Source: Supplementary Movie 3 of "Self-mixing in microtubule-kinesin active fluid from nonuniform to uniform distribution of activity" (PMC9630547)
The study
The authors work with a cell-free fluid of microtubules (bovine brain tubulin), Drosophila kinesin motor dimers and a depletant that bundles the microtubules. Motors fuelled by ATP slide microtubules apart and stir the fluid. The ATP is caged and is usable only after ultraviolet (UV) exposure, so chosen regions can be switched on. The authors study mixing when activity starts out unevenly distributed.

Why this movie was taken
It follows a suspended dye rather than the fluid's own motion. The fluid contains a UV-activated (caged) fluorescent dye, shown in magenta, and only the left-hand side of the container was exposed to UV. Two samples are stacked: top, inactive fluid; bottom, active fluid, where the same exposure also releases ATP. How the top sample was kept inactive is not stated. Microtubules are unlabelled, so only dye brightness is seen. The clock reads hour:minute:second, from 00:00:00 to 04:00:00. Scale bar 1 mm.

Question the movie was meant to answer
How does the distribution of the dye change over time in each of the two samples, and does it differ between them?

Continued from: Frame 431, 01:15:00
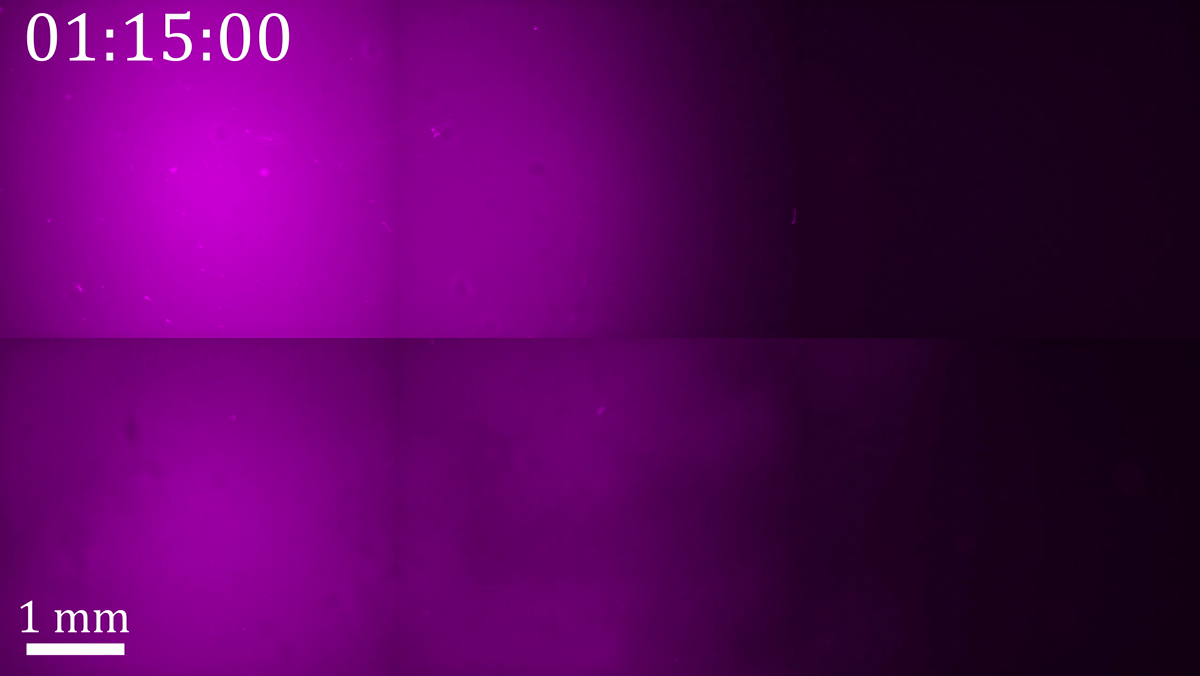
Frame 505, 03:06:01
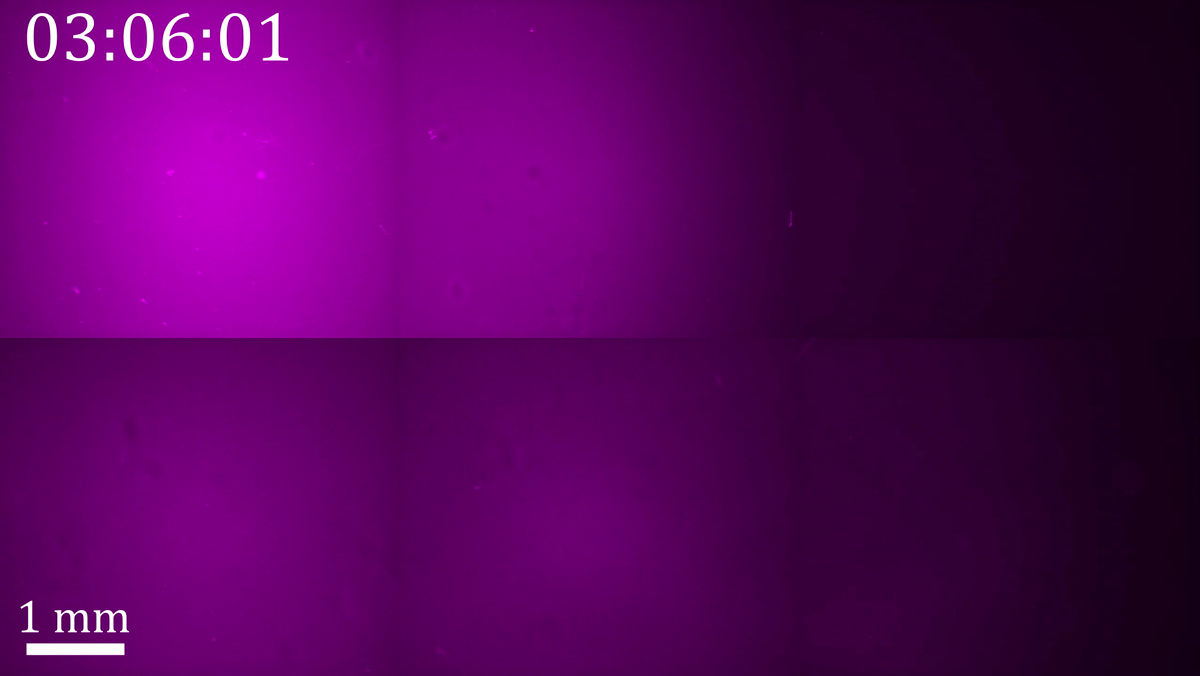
The active fluid is erasing its dye folds and approaching an even mixture, as expected once stirring has thinned dye-rich and dye-poor layers enough for diffusion to merge them. Bold lobes and inlets last until about 01:57:00; fainter ones then keep forming and moving until about 02:50:00, after which the field looks nearly smooth. The broad glow left in each image tile mostly reflects uneven illumination. The exposed half keeps dimming while the faint front advances roughly 1.6 mm, slowing from about 0.35 to 0.2 µm/s. Fading folds do not mean that the kinesins have run out of ATP: dye must differ from place to place to reveal flow. Suspended specks keep changing position between images, and residual patches differing by 5–10% still rearrange within minutes, so stirring continues. Weaker motor activity from spent or diluted ATP remains possible.

The inactive fluid still holds most of its dye on the exposed side. Its faint glow extends perhaps 1–2 mm further without folding, while its specks keep their places apart from a small common shift. Diffusion thus carries a faint edge about as far in this interval, but moves far less dye and homogenizes the container far more slowly.

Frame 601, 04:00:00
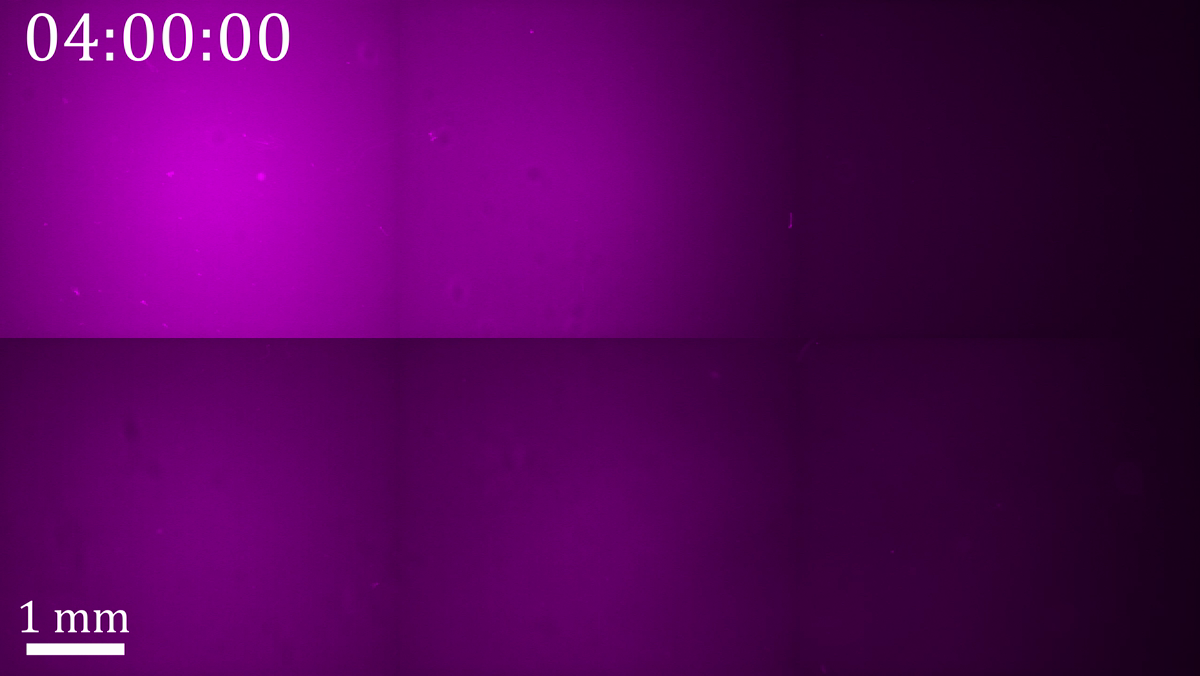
The active fluid is making only small final adjustments, because stirring has already merged most of its dye contrast. Its exposed side dims a little more while the far side gains faintly. No bold folds return, but faint patches differing by 5–10% still appear, move and vanish over several minutes, while the inactive fluid shows no such changes. Few of its suspended specks are found in the same place three minutes later, whereas most in the inactive fluid hold their positions. Flow therefore persists, most likely with kinesins still finding usable ATP, although the sparse images give no speed. Mixing looks advanced rather than complete: the far end stays dimmer, partly from uneven illumination.

The inactive fluid still keeps most of its dye on the exposed side behind a straight, broad gradient, with a little more glow beyond it. A small dye would typically diffuse roughly 2–3 mm in four hours, too little to even out a field about 12 mm long. Active stirring thus spreads dye farther and more evenly, probably by folding it into layers thin enough for diffusion to erase. The clock then holds at 04:00:00, so the final stillness does not show that the motors have stopped.

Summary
Kinesin dimers crosslink bundled microtubules and use released ATP to slide oppositely oriented filaments apart, probably dragging liquid with the bundles. Dye shows where that liquid and diffusion carry it; motors and microtubules are unseen. At 00:00:00 both samples hold their dye on the exposed side, but the active fluid's boundary is already folded. By 00:01:42 its tongues have merged, and a speck travels at roughly 4–10 µm/s over the first four minutes. Through 00:11:36 dark inlets enter, thin and fade, then re-form elsewhere, while the inactive fluid's straight boundary only softens. By 00:27:00 active tongues lie beyond the starting boundary. The dye reservoir dims while the front moves at about 0.5 µm/s, slowing to about 0.2 µm/s by 03:06:01. Bold folds last until about 01:57:00 and fainter ones until about 02:50:00; by 04:00:00 the active fluid is much more even. Faint patches and specks still move there to the end, so stirring had not stopped. Stirring probably stretches dye into layers thin enough for diffusion to merge.

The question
Yes, the distributions differ. Inactive fluid keeps most dye on the exposed side for four hours behind a straight edge that broadens continuously, from about 0.7 mm at the start to 1.2 mm by 00:27:00 and further by 04:00:00, as diffusion predicts. Active fluid folds its boundary (00:01:42–00:11:36), carries dye outward (00:27:00), and ends dimmer on the exposed side and brighter beyond (04:00:00), though not uniform: matched near and far regions differ about 3-fold in brightness, against about 8-fold in the inactive fluid. The faintest leading edge reaches about as far in both, so the difference lies in how much dye moves. The movie answers this clearly in qualitative terms, but only partly in quantitative ones: there is one sample of each, illumination is uneven, late frames are sparse, and brightness is uncalibrated. It shows faster mixing with activity, but not ATP distribution or motor activity.

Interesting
1. Inactive dye behaves like a diffusing small molecule: roughly 200–300 µm²/s fits its boundary throughout, and a bright patch at its lower edge halves its excess by 00:07:48 and disappears by about 01:15:00, suggesting a somewhat lower value. The active profile spreads as if about three times faster. Moderately sure; compare with photobleaching recovery.

2. Active dye folds beyond the starting boundary, while its front moves far slower than the speck. ATP probably spreads with the dye and extends activity, with back-and-forth flow acting like enhanced diffusion. A companion movie with labelled microtubules supports this: the bundled zone lies about 4 mm past its UV edge by 01:47. Fairly sure of the speeds, less of ATP; use an ATP sensor.

3. The active field loses roughly a quarter of its total brightness, which the gain beyond the boundary does not replace, while the inactive total does not fall. Dye may be stirred out of view, but brightness is uncalibrated. Unsure; image the whole container.

4. Inactive specks keep their relative positions for four hours, with a common shift below 0.1 mm that suggests sample or stage drift. A passive microtubule network may hold them, or they may stick to the walls. Unsure; track beads at several depths, with and without microtubules.

